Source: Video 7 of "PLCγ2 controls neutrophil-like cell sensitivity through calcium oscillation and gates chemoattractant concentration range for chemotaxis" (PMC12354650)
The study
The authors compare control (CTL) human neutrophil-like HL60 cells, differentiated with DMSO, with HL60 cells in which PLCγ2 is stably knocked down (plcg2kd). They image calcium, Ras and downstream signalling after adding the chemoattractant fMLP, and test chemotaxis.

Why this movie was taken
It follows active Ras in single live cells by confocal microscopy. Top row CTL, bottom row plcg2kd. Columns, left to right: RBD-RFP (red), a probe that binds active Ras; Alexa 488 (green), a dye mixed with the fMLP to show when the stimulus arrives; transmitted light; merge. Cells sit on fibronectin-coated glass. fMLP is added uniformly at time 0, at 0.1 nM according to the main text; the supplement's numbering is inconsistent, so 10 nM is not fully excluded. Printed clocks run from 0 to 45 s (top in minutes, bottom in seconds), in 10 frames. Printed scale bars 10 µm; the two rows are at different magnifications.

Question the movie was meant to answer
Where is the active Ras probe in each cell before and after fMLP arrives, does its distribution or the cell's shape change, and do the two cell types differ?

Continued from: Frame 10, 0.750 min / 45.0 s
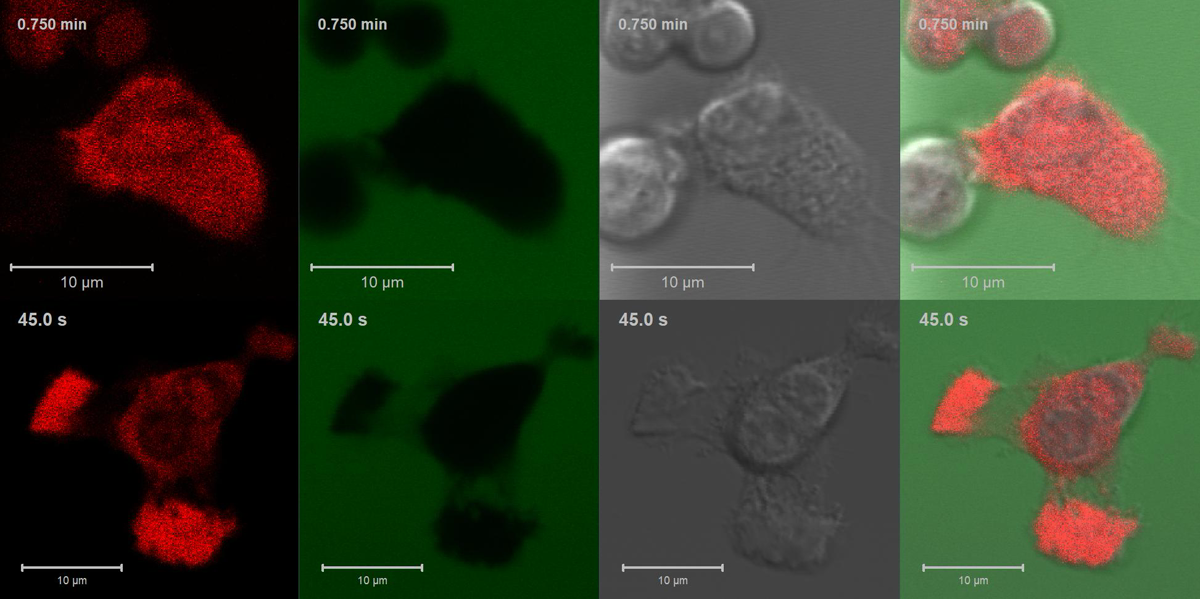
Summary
In neutrophil-like cells, fMLP receptors signal through Gβγ to Ras, which supports PI3K signalling and actin-driven protrusion. RBD-RFP moves from cytosol to membrane where Ras is GTP-loaded. At 0 s the probe is mainly cytosolic in both cells, although the plcg2kd cell is already spread and asymmetric. Dye reaches plcg2kd at about 5 s and surrounds both cells by 10 s, with no clear Ras recruitment yet. At 15 s the plcg2kd cell enriches probe in its ruffled margin while its perinuclear cytoplasm dims to about half; by 20–25 s a one-sided arc holds roughly three times more probe per dye-excluding volume than the body. At 30–35 s the arc breaks into patches and sheet between them retracts. By 45 s two bright pads remain, joined to the body by probe-poor sheet and strands; they have advanced, and the nuclei have moved about 2 µm toward that side since 20 s. Ras–PI3K–actin feedback probably sustains them. The losses at 40 s were mostly a focus shift. The CTL cell remodels modestly throughout, with probe cytosolic and no convincing rim.

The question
The movie answers it partly. Before stimulation, neither cell shows clear membrane recruitment. After fMLP, the plcg2kd probe moves to ruffled margins (15–25 s) and stays in protrusive pads (35–45 s), without visible overall switch-off. The CTL edge never exceeds its interior by more than about 10%. In the companion movie at the other dose (probably 10 nM), a control cell forms a rim about twice its interior by 20 s, so the probe can report recruitment in control cells. Both shapes change, plcg2kd more strikingly; focus shifts (5, 10 and 40 s) spoil some comparisons, but plcg2kd body size matches from 20 to 35 s and at 45 s, so its advance is real. The difference fits PLCγ2 restraining Ras, perhaps at low fMLP, possibly through CAPRI, a calcium-promoted Ras inactivator in HL60 cells [PMC9630474]; calcium and CAPRI are not measured here. One cell each, unequal starting shapes and no unstimulated time course mean it cannot establish cause. Dye around plcg2kd peaks at 10 s and falls by almost half, while around CTL it rises, so stimulus time courses may differ.

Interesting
1. The plcg2kd cell splits one Ras-active arc into two widely separated pads in spatially even fMLP, retracting sheet between them. Rival fronts may each be self-sustaining, which could impair directional choice. The splitting is clear, the mechanism a guess. Test with fast 3D imaging of RBD and actin probes, with PI3K or Arp2/3 inhibition, and a gradient.

2. The strongest response develops on the side that was already spread, and the nuclei shift that way, while the opposite process stays dim. Existing polarity or adhesion may bias where Ras fires. Confidence is moderate, because it is one cell. Test with latrunculin-treated, rounded cells, or compare fibronectin with non-adhesive surfaces.

3. The probe-rich pads connect to the body through probe-poor sheet. Active Ras may be confined to a domain within continuous membrane. Dye exclusion argues against thickness alone, but membrane folding may exaggerate the boundary. Confidence is moderate. Test by co-expressing a membrane marker and a non-binding RBD mutant, reporting the RBD/membrane ratio in z-stacks, with PLCγ2 rescue.

